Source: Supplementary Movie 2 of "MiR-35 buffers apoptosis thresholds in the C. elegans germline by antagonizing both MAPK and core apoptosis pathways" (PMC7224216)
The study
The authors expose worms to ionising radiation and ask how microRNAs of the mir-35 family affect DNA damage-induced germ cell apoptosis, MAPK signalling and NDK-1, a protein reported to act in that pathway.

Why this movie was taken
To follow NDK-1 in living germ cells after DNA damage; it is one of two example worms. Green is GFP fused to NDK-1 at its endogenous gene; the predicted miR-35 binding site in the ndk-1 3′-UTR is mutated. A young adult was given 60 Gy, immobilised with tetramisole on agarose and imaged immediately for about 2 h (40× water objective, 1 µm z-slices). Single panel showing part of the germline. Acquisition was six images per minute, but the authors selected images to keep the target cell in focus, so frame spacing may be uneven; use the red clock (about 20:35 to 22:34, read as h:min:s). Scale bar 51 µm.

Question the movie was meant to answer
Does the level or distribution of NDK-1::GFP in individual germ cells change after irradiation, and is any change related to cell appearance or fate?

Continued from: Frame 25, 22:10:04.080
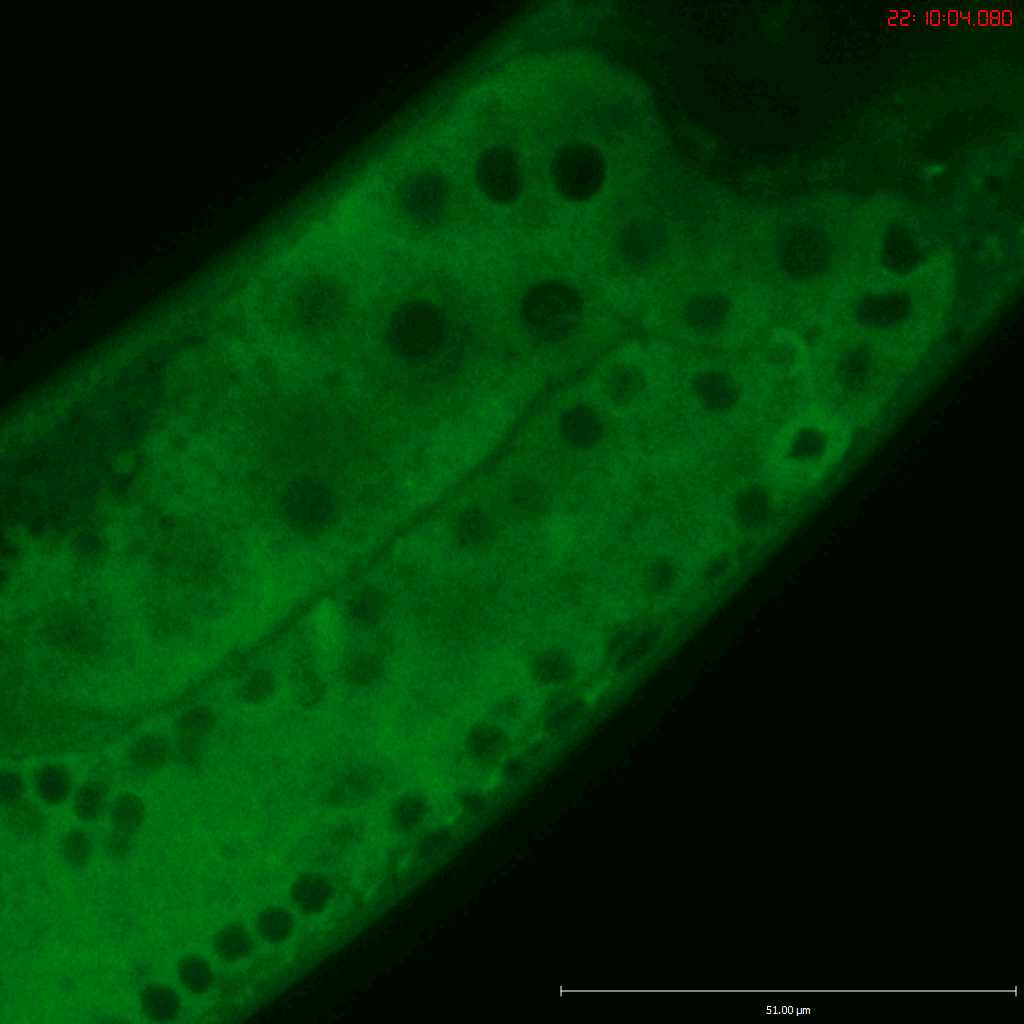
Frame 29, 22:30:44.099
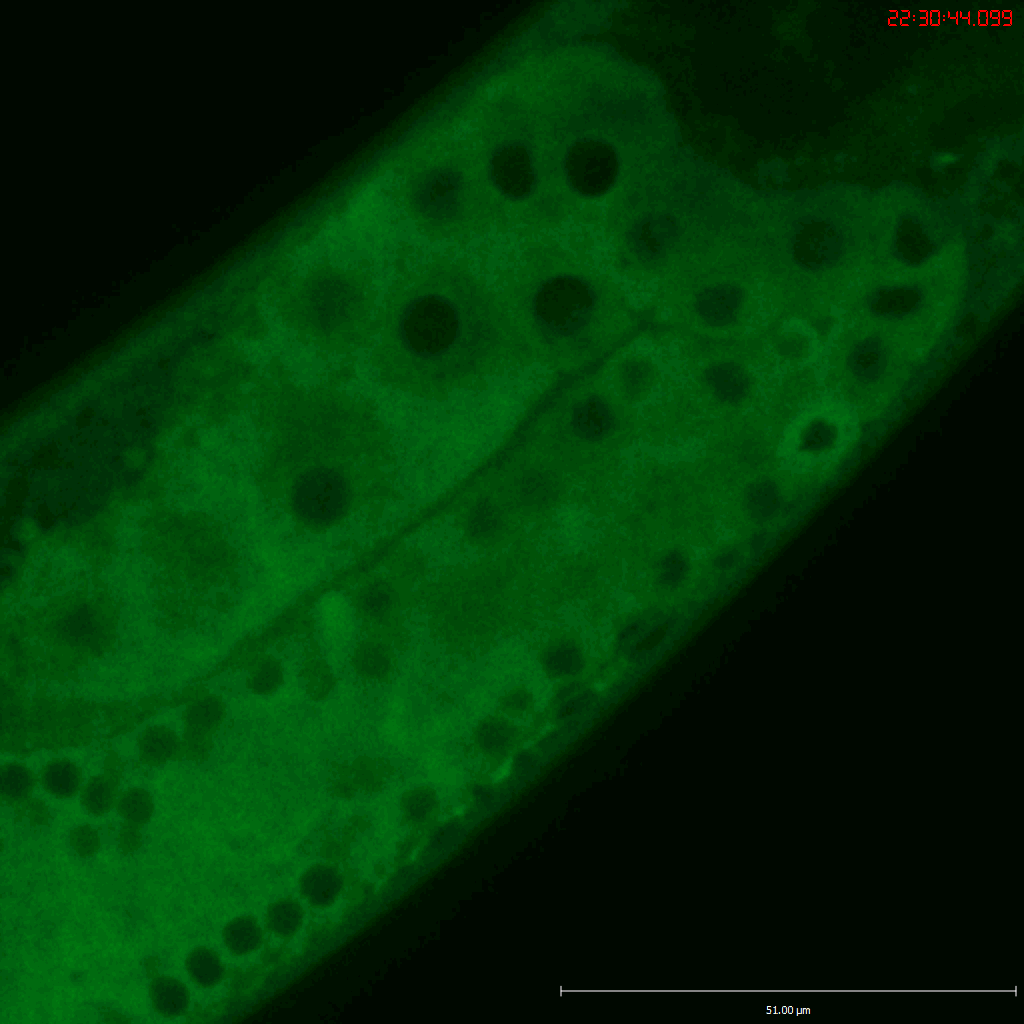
The outer-edge cell near the loop keeps its NDK-1 enrichment to the end of this interval without becoming a compact corpse. Its halo dims a little at the last, but nearby cytoplasm dims too and the halo stays about 35% above it, so this is not clear loss of NDK-1. The nucleus remains about 3.5 µm: the shrinkage of the first hour has stopped rather than run on to collapse. The cell is probably still partly closed off from the rachis; a stalled early death remains possible.

The two thin-rimmed cells behave differently. The small ringed cell regains a darker nucleus within five minutes, then pales again inside an incomplete ring about 5 µm across, a reversal that favours a changing optical section over lasting nuclear entry of NDK-1. Both rims are now only about 15% above nearby cytoplasm, roughly half their strength at 21:42. They may be losing NDK-1 or rejoining the shared pool, though focus could contribute. The first enriched patch persists.

Over two hours, NDK-1 enrichment therefore marks a few cells without revealing their fate. In other work, corpses after 60 Gy are still increasing toward a plateau at about 24 hours [PMC3836707], so this window may be too early, and one irradiated worm cannot establish cause.

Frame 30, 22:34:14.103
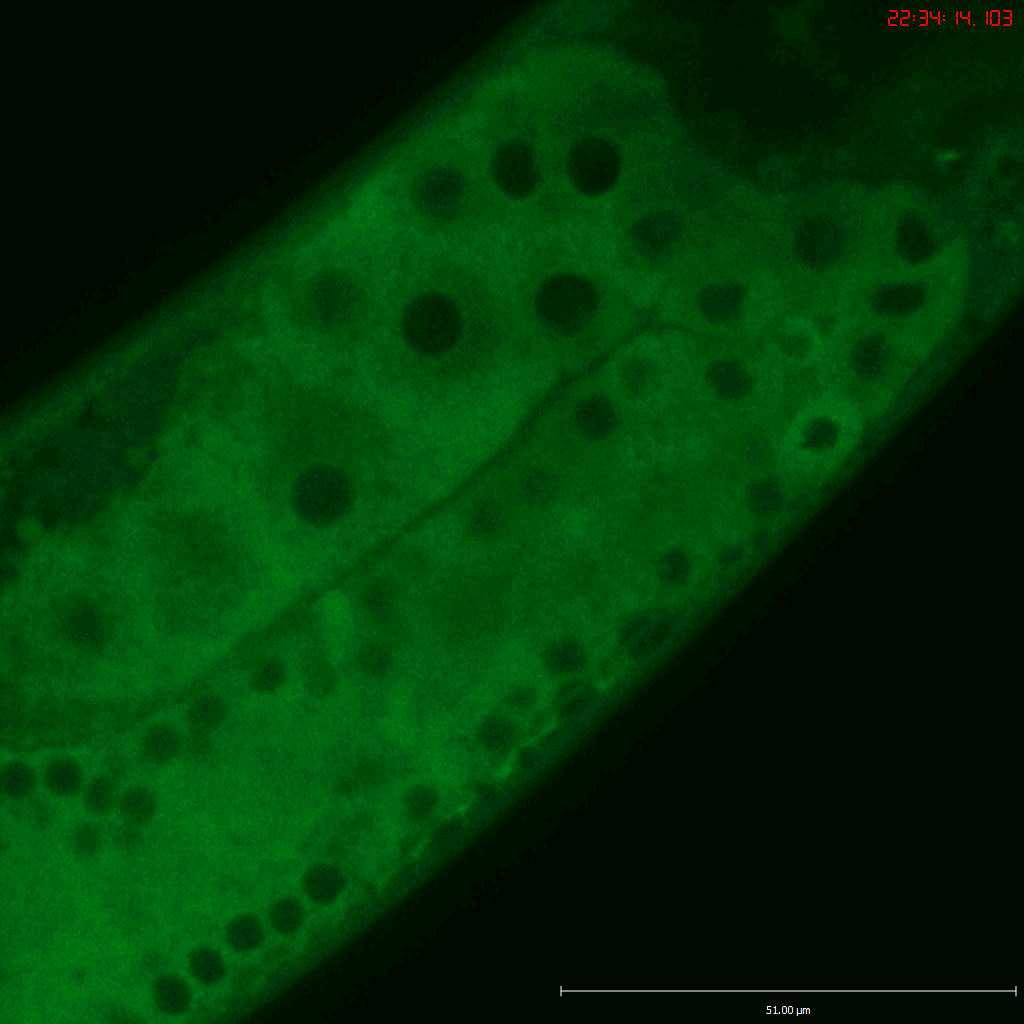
The germline does not visibly change over these last three and a half minutes, so the NDK-1-enriched cells end the movie in a stable state rather than midway through a rapid death. The outer-edge cell near the loop keeps its NDK-1::GFP halo, about 8 µm across, around an irregular nucleus of about 3.6 µm. The small ringed cell still has a pale centre and a weak, uneven rim, and the first enriched patch still lies against the limb boundary.

The source of the rims stays open. A thin crescent like that of the small ringed cell could belong to an engulfing sheath cell, which also contains NDK-1. The outer-edge halo, about 2 µm thick, looks more like the germ cell's own cytoplasm. Without a sheath or corpse marker, neither reading is settled.

Oocytes and other germ cells still keep NDK-1 largely out of their nuclei, so the persistent differences are local and cytoplasmic, with fate unresolved.

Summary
Meiotic germ cells share cytoplasm through the rachis, then enlarge into oocytes past the gonad loop. In other work, MAPK signalling drives pachytene progress and damaged cells die mainly near the loop. At 20:35, NDK-1::GFP fills the cytoplasm fairly evenly and stays low in nuclei, but near the loop one small nucleus already carries a faint NDK-1 arc and an outer-edge cell has a smallish, pointed nucleus. A patch beside the limb boundary, faint at 20:40, is about 50% above nearby cytoplasm by 20:57 and persists to 22:34. The outer-edge cell shows the clearest change: NDK-1 around its nucleus rises from about 10% above the rachis at 20:57 to 30% at 21:12 and 35–40% by 21:46, while the nucleus shrinks from about 4.2 to 3.4 µm; both then stay steady. Two other cells carry thinner rims around round nuclei, strongest near 21:42 and weaker by the end. These cells are probably partly closed off from the rachis, concentrating or retaining NDK-1. None visibly rounds up and detaches as a corpse. The germline dims generally, probably through bleaching or depth. The transient dark zone in the oocyte limb (21:46) fits a focal shift, because oocyte nuclei reappear by 22:10.

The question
Partly. NDK-1::GFP does become locally enriched in the cytoplasm of a few germ cells: compare 20:35 with 20:57 for the boundary patch, and 20:57 with 21:12 and 21:46 for the outer-edge cell, whose halo brightens while its surroundings dim. No lasting nuclear entry is seen. The link with appearance is inconsistent: in the outer-edge cell the rise accompanies nuclear shrinkage, but rims also surround smooth, round nuclei, and an unringed neighbour's nucleus shrinks from about 5.5 to 4 µm and becomes angular without gaining NDK-1. Fate is unresolved. A review by NDK-1 researchers, describing the published study, reports raised NDK-1::GFP in germ cells destined to die [PMC7109179], and the second irradiated worm also shows NDK-1 rims around irregular nuclei near the gonad's turn, but this movie does not show an enriched cell completing death. Focus shifts affect the thin rims most, and without an unirradiated control or a death marker, radiation and apoptosis cannot be established as causes.

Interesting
1. NDK-1 stays unevenly distributed within a syncytium for more than an hour. This could mean closed rachis openings, NDK-1 binding to local structures or local synthesis. Persistence is fairly certain, the mechanism is not. Bleaching NDK-1::GFP in halo cells and their neighbours, with a membrane marker, would compare exchange; a CED-1 marker would show whether thin rims belong to engulfing sheath cells.

2. Nuclei near the loop shrink and become angular whether or not NDK-1 gathers around them. Radiation damage, water loss or prolonged immobilisation could cause this. The shrinkage in the outer-edge cell and one neighbour is fairly certain; how general it is remains uncertain because sections vary. Full z-stacks of unirradiated, equally immobilised worms with a nuclear marker would separate these.

3. The distal rachis is about 25% brighter than cytoplasm near the loop, already at 20:35 and still at 22:34. NDK-1 could decline as germ cells mature, but depth could also explain this, so confidence is low. Full z-stacks of extruded gonads, with a uniform germline reporter as reference, would separate these.

